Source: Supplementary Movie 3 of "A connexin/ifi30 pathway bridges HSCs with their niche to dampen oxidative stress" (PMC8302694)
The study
The authors ask how blood stem and progenitor cells in the caudal hematopoietic tissue (CHT), a transient niche in the tail of the zebrafish embryo, cope with reactive oxygen species, and whether gap junctions (connexin channels) between these cells and their niche matter. One tool is heptanol, a drug that blocks gap junctions.

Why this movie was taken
It is the untreated reference for a set of movies testing whether heptanol affects the heart or blood circulation. It shows the CHT region of the tail of a living, non-treated globin:GFP embryo at 48 hours post fertilization. Green: GFP in erythrocytes (red blood cells). Single panel, one colour. The scale bar is labelled only "200 pixel"; its size in micrometres, the frame interval and the total duration are not given. Matched by file order, the authors' movie list and the green signal; an earlier draft numbered the movies differently, and no label in the frames gives the treatment.

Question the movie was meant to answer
What do the labelled red blood cells do in the tail of an untreated embryo, and does this differ from place to place or change over time?

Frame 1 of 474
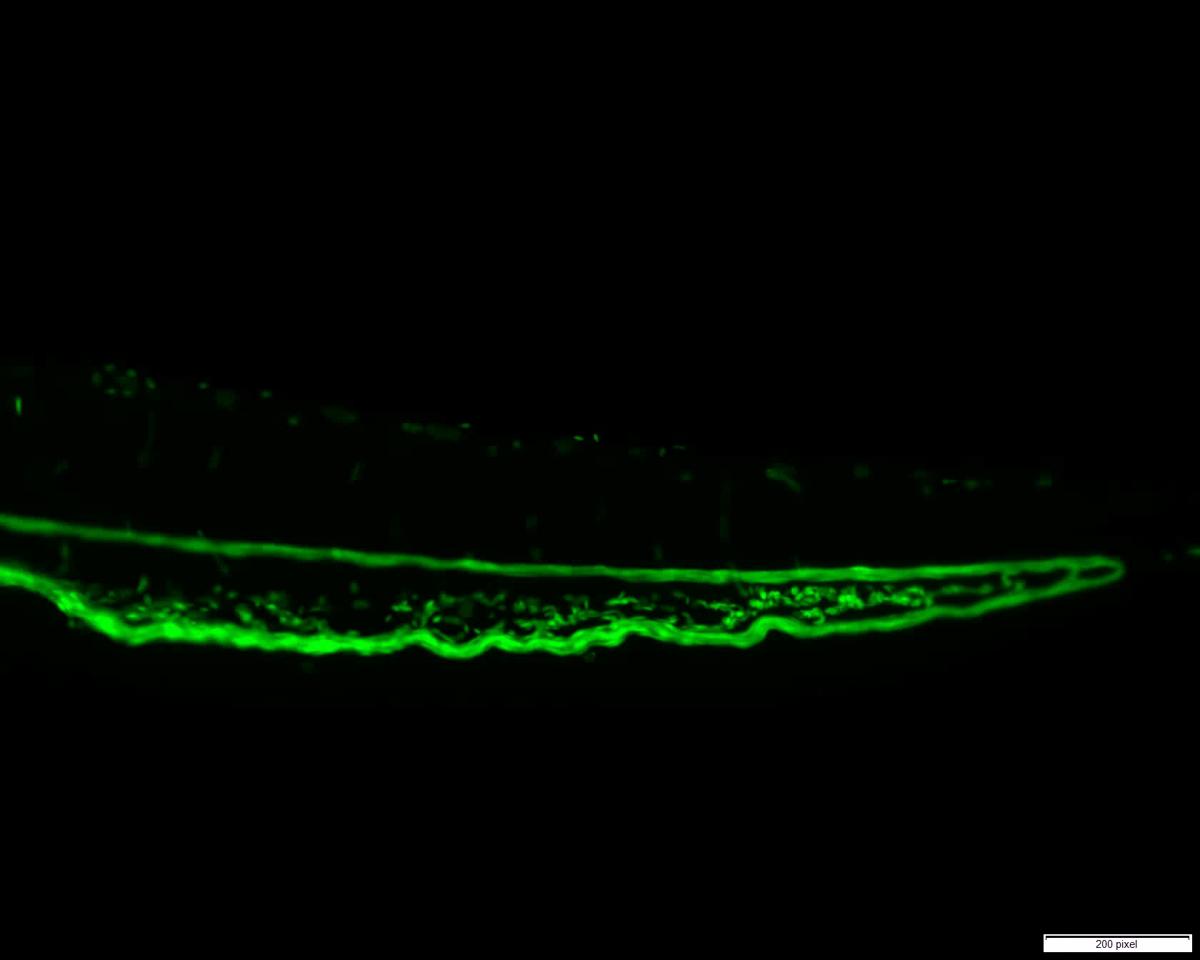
The system is the tail circulation of a two-day-old zebrafish, traced by its red cells. Globin:GFP marks erythrocytes, at this age mostly primitive ones; the vessel walls, stem cells and stromal niche are unlabelled, so vessels appear only where red cells fill them. From other work, the heart drives blood down the caudal artery beneath the notochord; it turns near the tail tip and returns through the caudal vein. Between the two lies the CHT, a plexus of venous sinusoids where slower flow lets blood stem cells lodge beside endothelium and stroma. Because heptanol could also disturb the heart's gap junctions, and so niche perfusion, this untreated embryo sets the baseline.

The circuit is well filled here: erythrocytes form an unbroken, narrow arterial column that loops round at the tail tip into a broader, wavy venous column, brightest toward the trunk, probably because tributaries add cells. The smooth columns suggest cells too fast or too crowded to resolve, whereas those in the plexus stand out singly or in short chains, probably moving slowly or lodged. Sparse cells along the back and between the somites fit thinly filled dorsal and intersegmental vessels. One frame cannot establish flow, direction or heartbeat; later frames must.

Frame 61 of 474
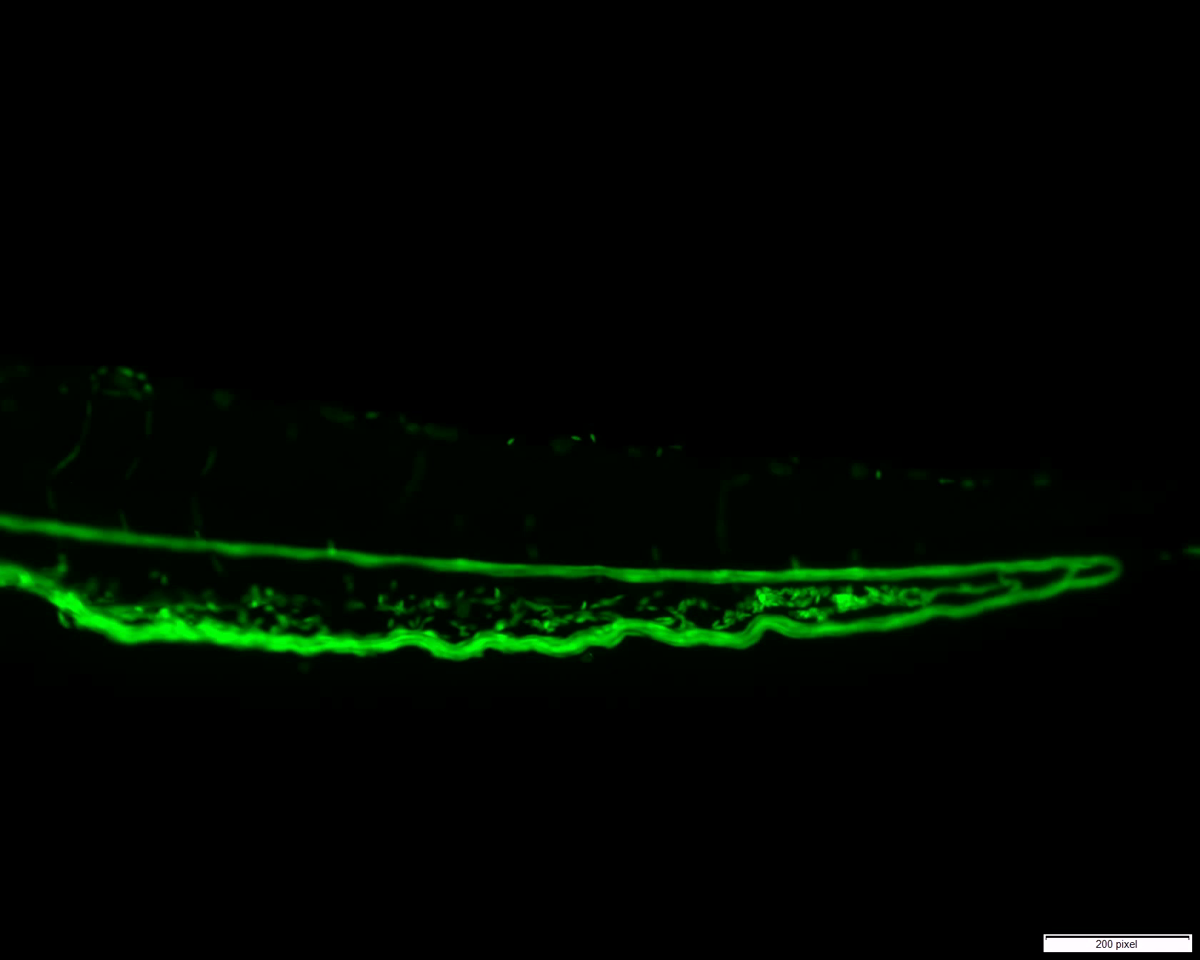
The heart is perfusing this tail in regular pulses, with red cells turning over continuously while the circuit stays filled. Erythrocytes in the artery swing from lumpy to smooth and back about seven times in this interval, roughly once every nine frames, and plexus cells swing from ovals to threads with them, as expected if motion blur lengthens each cell at the fast part of a beat. Between successive images cells advance tailward in the artery and trunkward in the vein, so the circuit runs as other work predicts.

Some intersegmental vessels lift erythrocytes from the artery toward the back, whereas others bring them down, so arterial and venous branches are both open but carry few cells at a time. Plexus cells drift trunkward far more slowly than those in the artery. They creep most slowly in the crowded pocket nearer the tail tip, so it persists because cells linger there while still moving. Several bright spots along the back keep their places just outside the line that moving cells follow; they may be stalled erythrocytes in side pockets or other fluorescent cells.

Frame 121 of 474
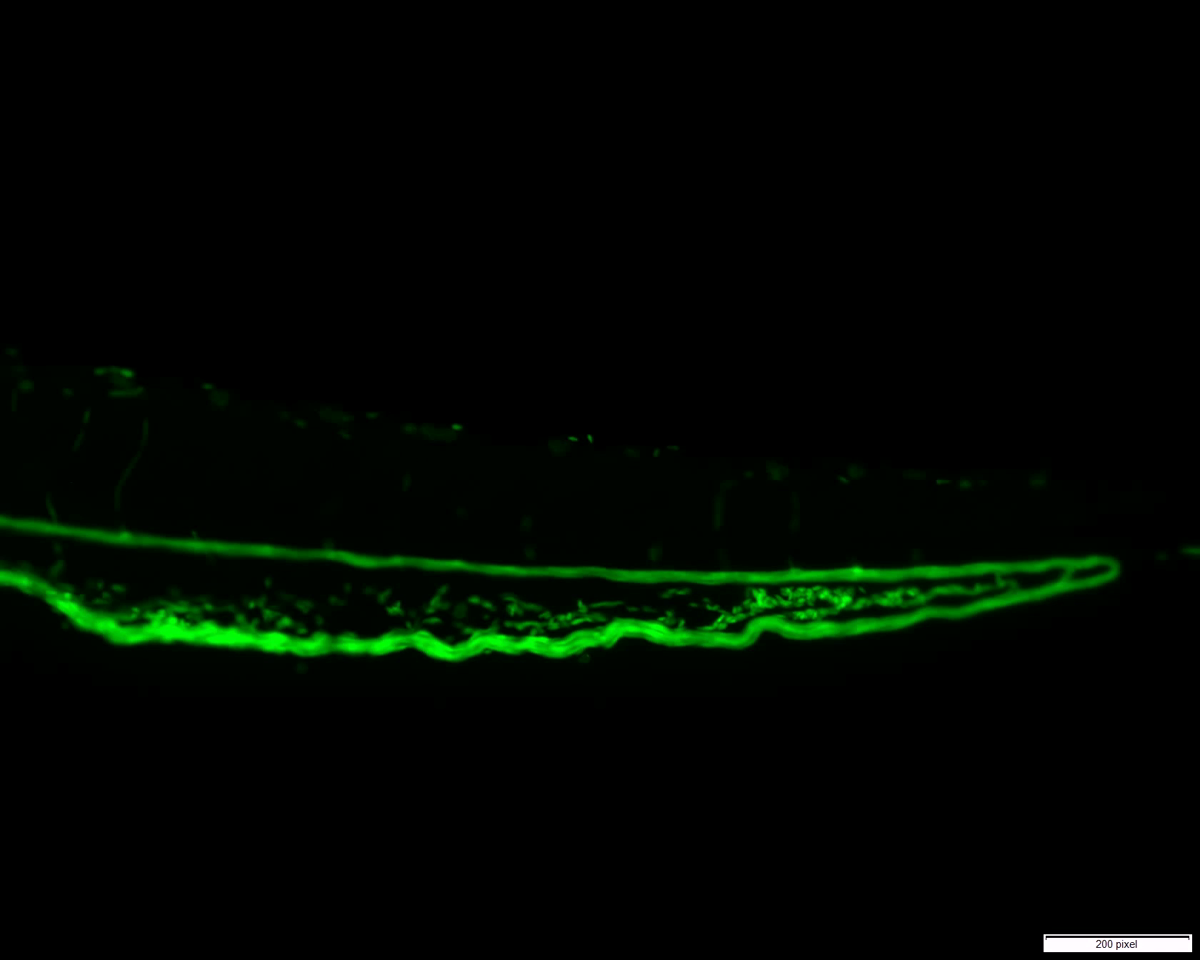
Perfusion of the main circuit looks steady across this interval, again with about seven pulses: the artery, tail-tip loop and vein stay filled and their cells keep the same average speeds, while erythrocytes keep redistributing through the finer branches. The pulse reading holds in the side branches too, because intersegmental cells tend to be short spots when the artery is lumpy and longer streaks when it smooths, as expected if flow speeds up with each beat.

Near the trunk, erythrocytes repeatedly run from the back down a branch that passes the artery and joins the vein. It is therefore working as a venous intersegmental vessel, while branches nearer the tail tip carry cells up from the artery.

In the crowded pocket of the plexus toward the tail tip, dense clumps have given way to more separate cells. Cells there are rearranging as they creep trunkward, so the pocket probably persists because of sinusoid shape and slow transit rather than one fixed plug.

Along the back, cells pass through the dorsal vessel while a few spots beside their path hold still, so the vessel itself is open.

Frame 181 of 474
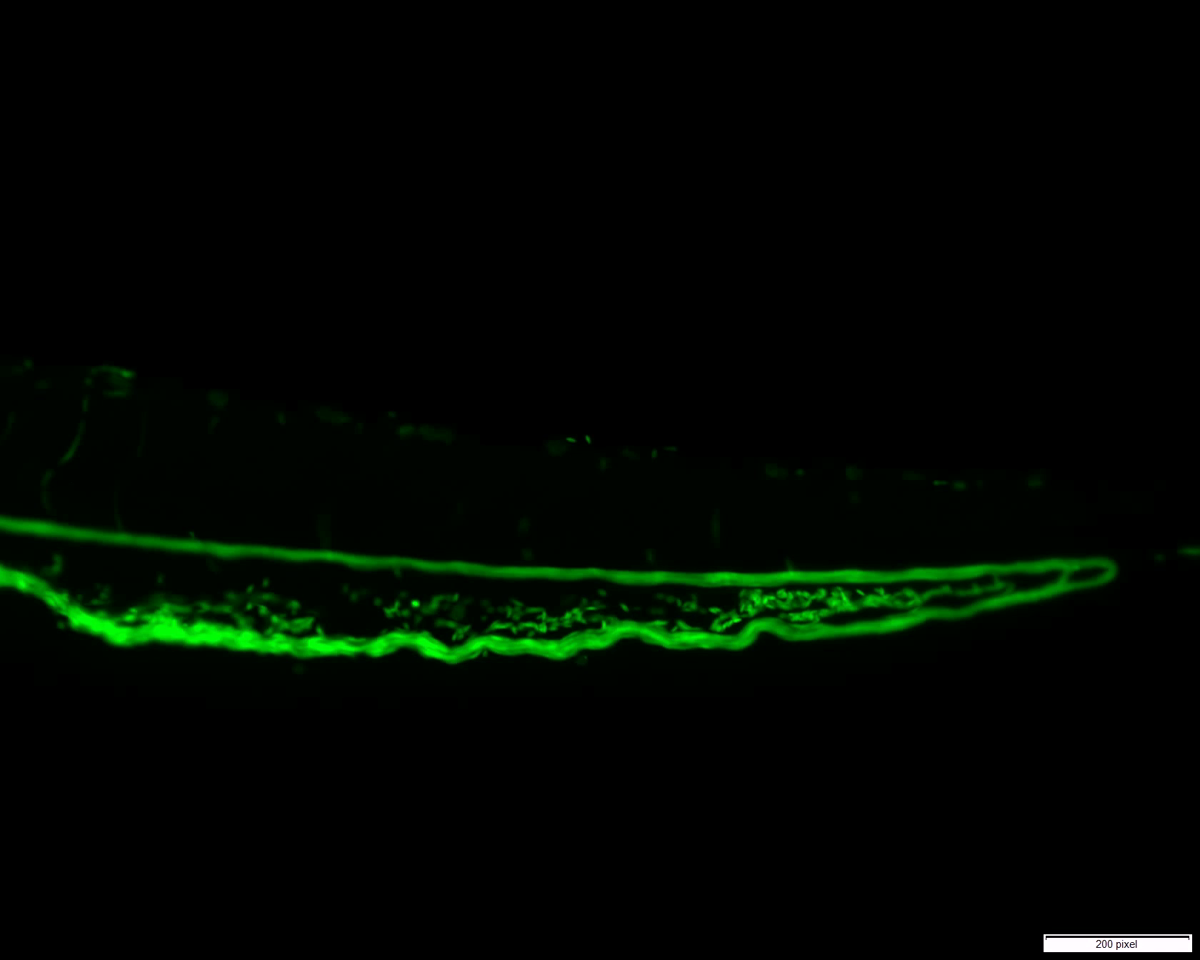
An erythrocyte is coming to rest in mid-CHT while the circulation around it holds steady. A bright cell drifts trunkward through the plexus over the last ten frames or so, passes its neighbours and slows almost to a stop as a sharp, round spot, probably caught on the sinusoid wall or in a narrowing. It arrived with the flow, which argues against a resident macrophage.

The artery has already smoothed in the current frame while vein and plexus cells still stand out, consistent with each pulse reaching the artery slightly before the venous side. Farther tailward, an erythrocyte hesitates at the mouth of an intersegmental vessel for about ten frames before moving up it, so entry to these branches is intermittent.

Just before the tail tip, a short filled link joins the arterial and venous limbs, so some blood probably turns back there rather than rounding the whole loop. In the tailward pocket, erythrocytes line up in curved chains around dark gaps, probably the unlabelled tissue pillars that give this plexus its honeycomb form in other work [PMC5054008]; stem cells and stroma could sit there but are not visible.

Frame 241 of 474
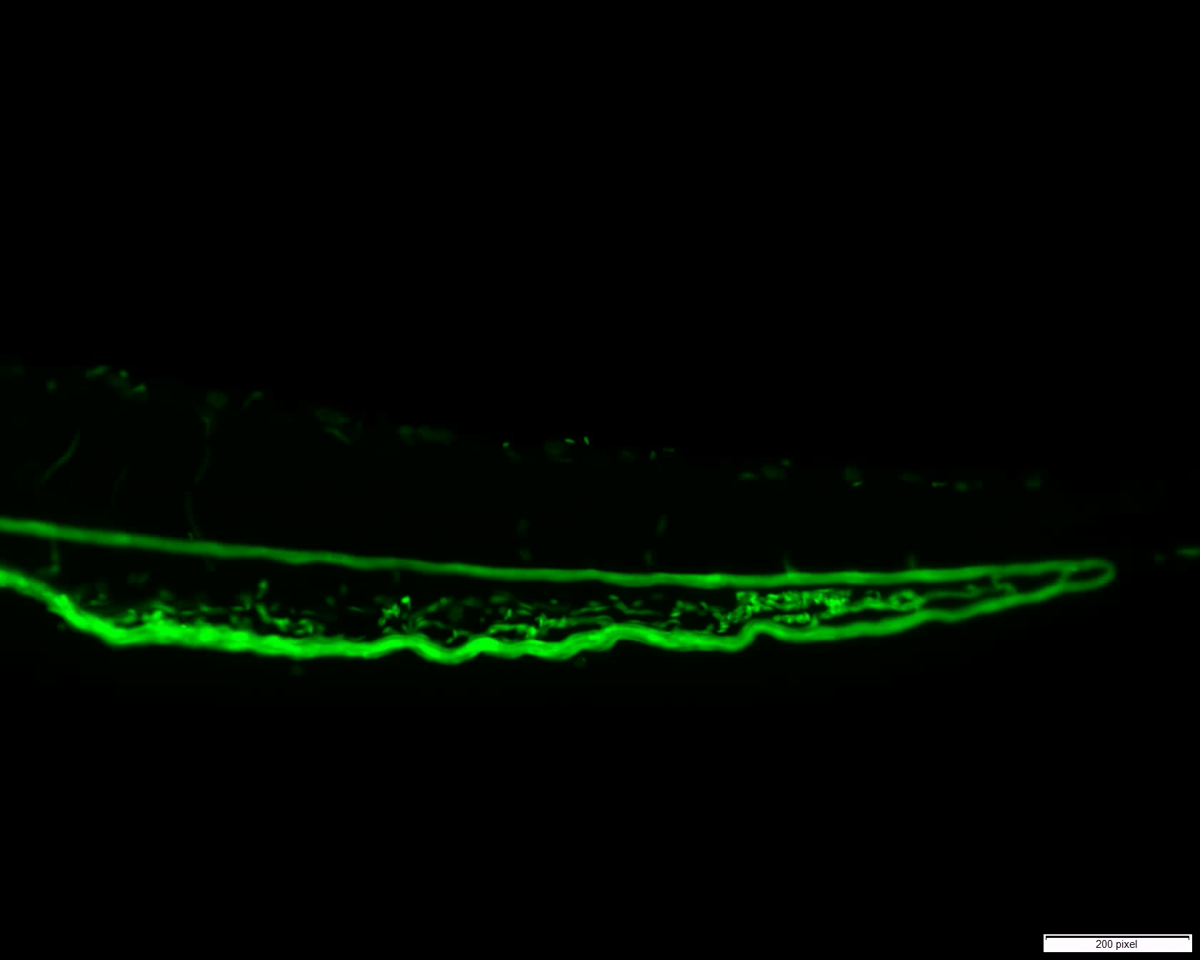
The tail remains steadily perfused, and the pulse clearly reaches the venous side. Near the trunk, the vein's red cells go from lumpy to smooth with the same rhythm as the artery and slightly behind it. The beat has also quickened slightly, now returning about every eight frames rather than nearly nine, if frames are evenly timed; the embryo may be warming or recovering from handling, but nothing here reports the cause. The current frame falls in a fast phase: the large columns are smooth and many plexus cells are drawn into threads.

A small bright spot persists where one trunkward intersegmental vessel crosses the artery, while erythrocytes keep descending through that vessel past it, now as a long streak. If the spot is a lodged erythrocyte, it does not seal the branch, which drains blood from the back rather than leaving the artery.

The round cell that came to rest in mid-CHT settles at the start of this interval and then stays put. Elsewhere in the plexus, erythrocytes drift trunkward and regroup, and the tailward pocket stays slowest and densest, consistent with local channel shape setting residence. The main circuit shows no stalling or loss of flow.

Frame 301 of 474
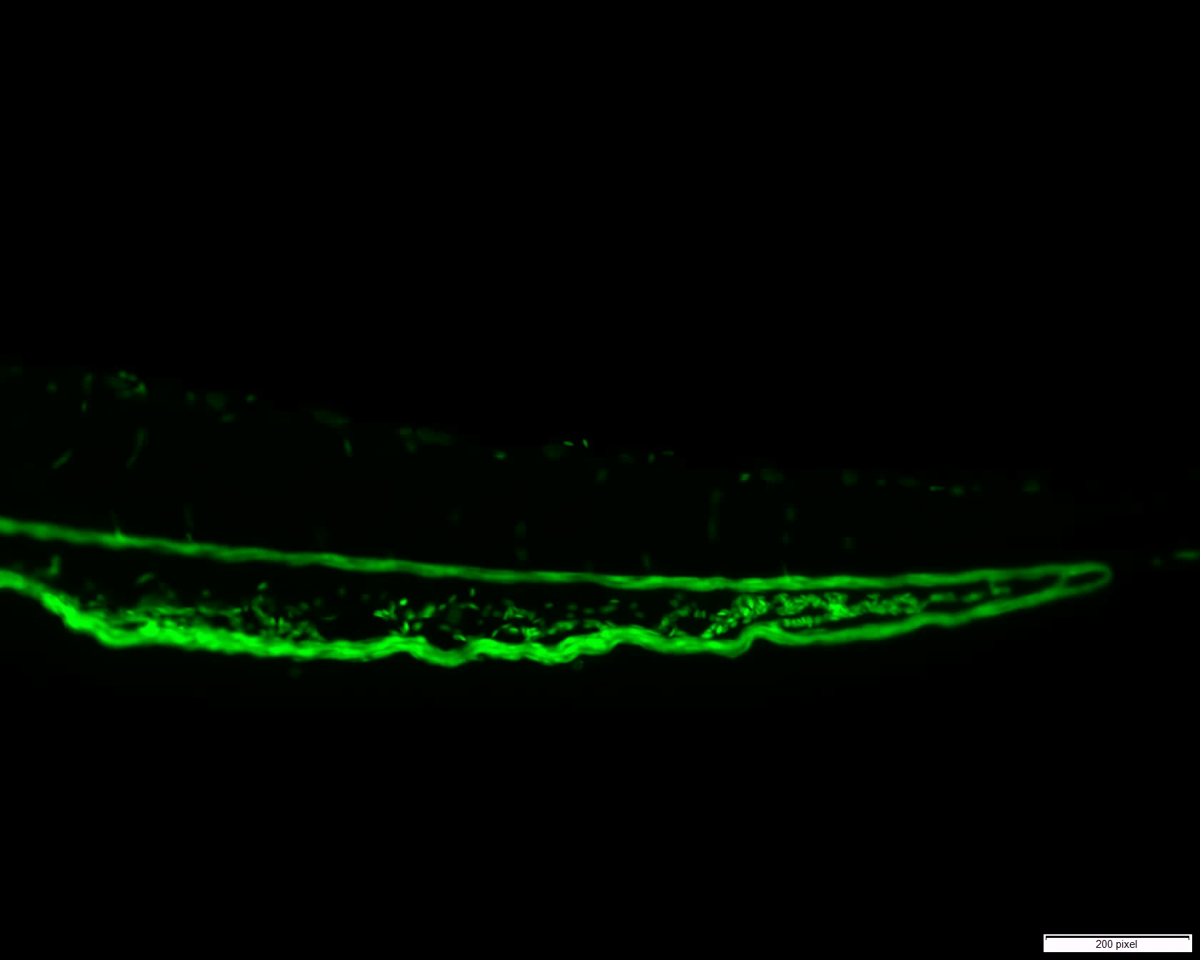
The heartbeat's pulse reaches the CHT plexus as well as the large vessels. At the previous note's moment the artery and vein were smooth and many plexus erythrocytes were drawn into threads. Now both columns show internal lumps and streaks, and the plexus cells stand out as short, separate ovals, as expected if flow slackens between beats and motion blur shrinks. These states alternate about seven times across the interval in artery and plexus together, so the two notes simply caught opposite phases and this is not a lasting slowdown.

Perfusion of the intersegmental vessels differs from branch to branch. In a mid-tail branch, two faint erythrocytes, or other fluorescent cells, have sat without any cell crossing the vessel above them. The upper one still holds, but the lower has begun to creep toward it late in this interval, so this stretch is not completely static. Cells come and go in branches on either side, including one nearer the tail tip that now carries a streak. A bright pair along the back also stays put, though whether it lies inside a vessel is unclear.

The tailward pocket still holds the densest cells, and the main circuit remains full.

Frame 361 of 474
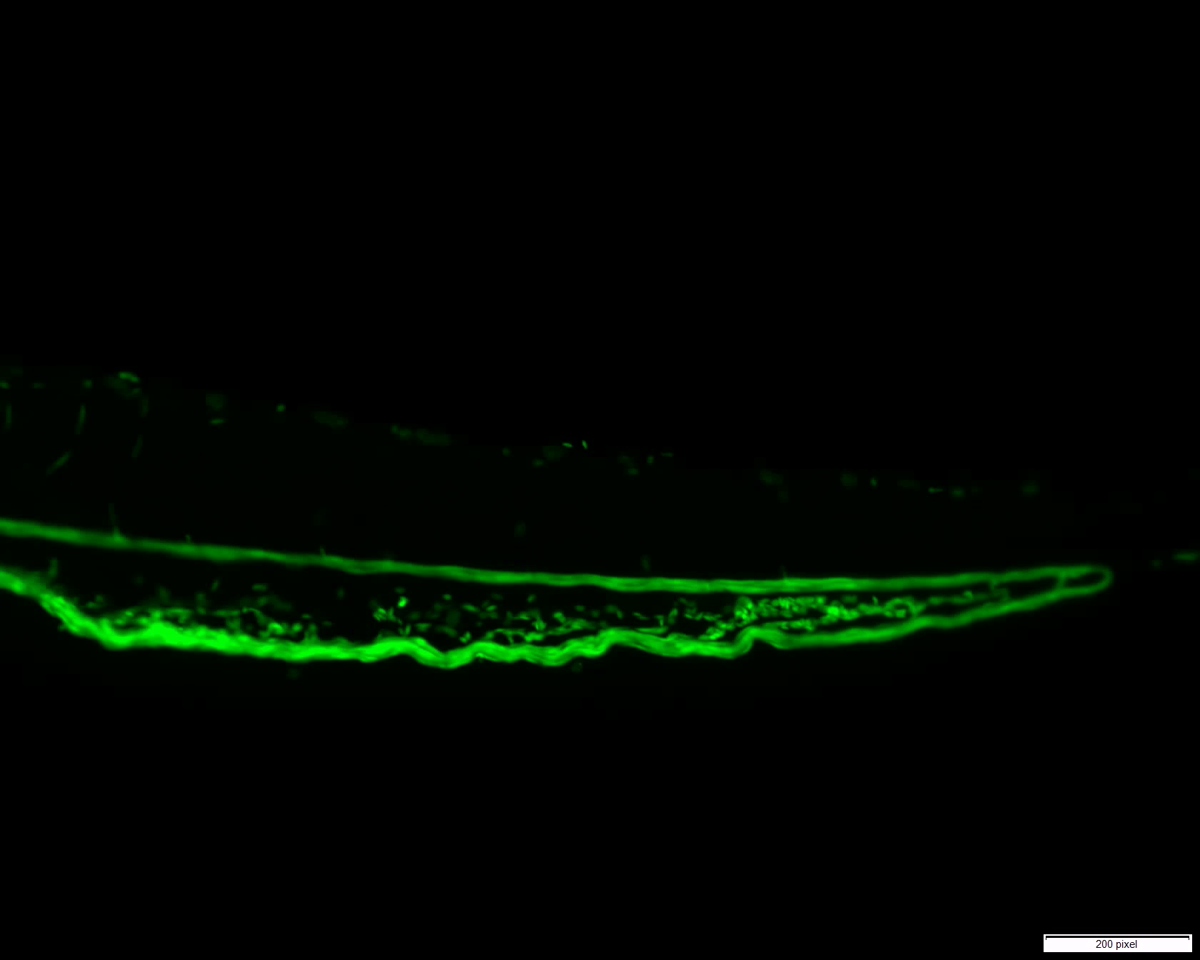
The main circuit stays steadily perfused, with a revealing change in a side branch that had seemed stalled. In the mid-tail intersegmental vessel, the lower of two long-stationary cells creeps toward the upper one, reverses, and slides back toward the artery, disappearing there shortly before frame 351, while the upper cell stays. Movement in and out by the same end, with nothing crossing the vessel above, fits a blind or unopened segment better than weak through-flow. In other work intersegmental vessels begin without flow and are later remodelled into arteries and veins [PMC6294260], so this one may not yet be connected.

A faint spot at the mouth of another branch toward the tail tip holds throughout, although erythrocytes still rise past it, and the bright pair along the back stays put.

The vein, and parts of the artery, show fine parallel streaks, probably erythrocytes travelling in side-by-side files, as expected for laminar flow without much mixing. Plexus cells keep shifting between ovals and threads with each beat, now about every 7.7 frames, and in the tailward pocket they again trace looped channels around dark gaps. The main channels show no progressive slowing.

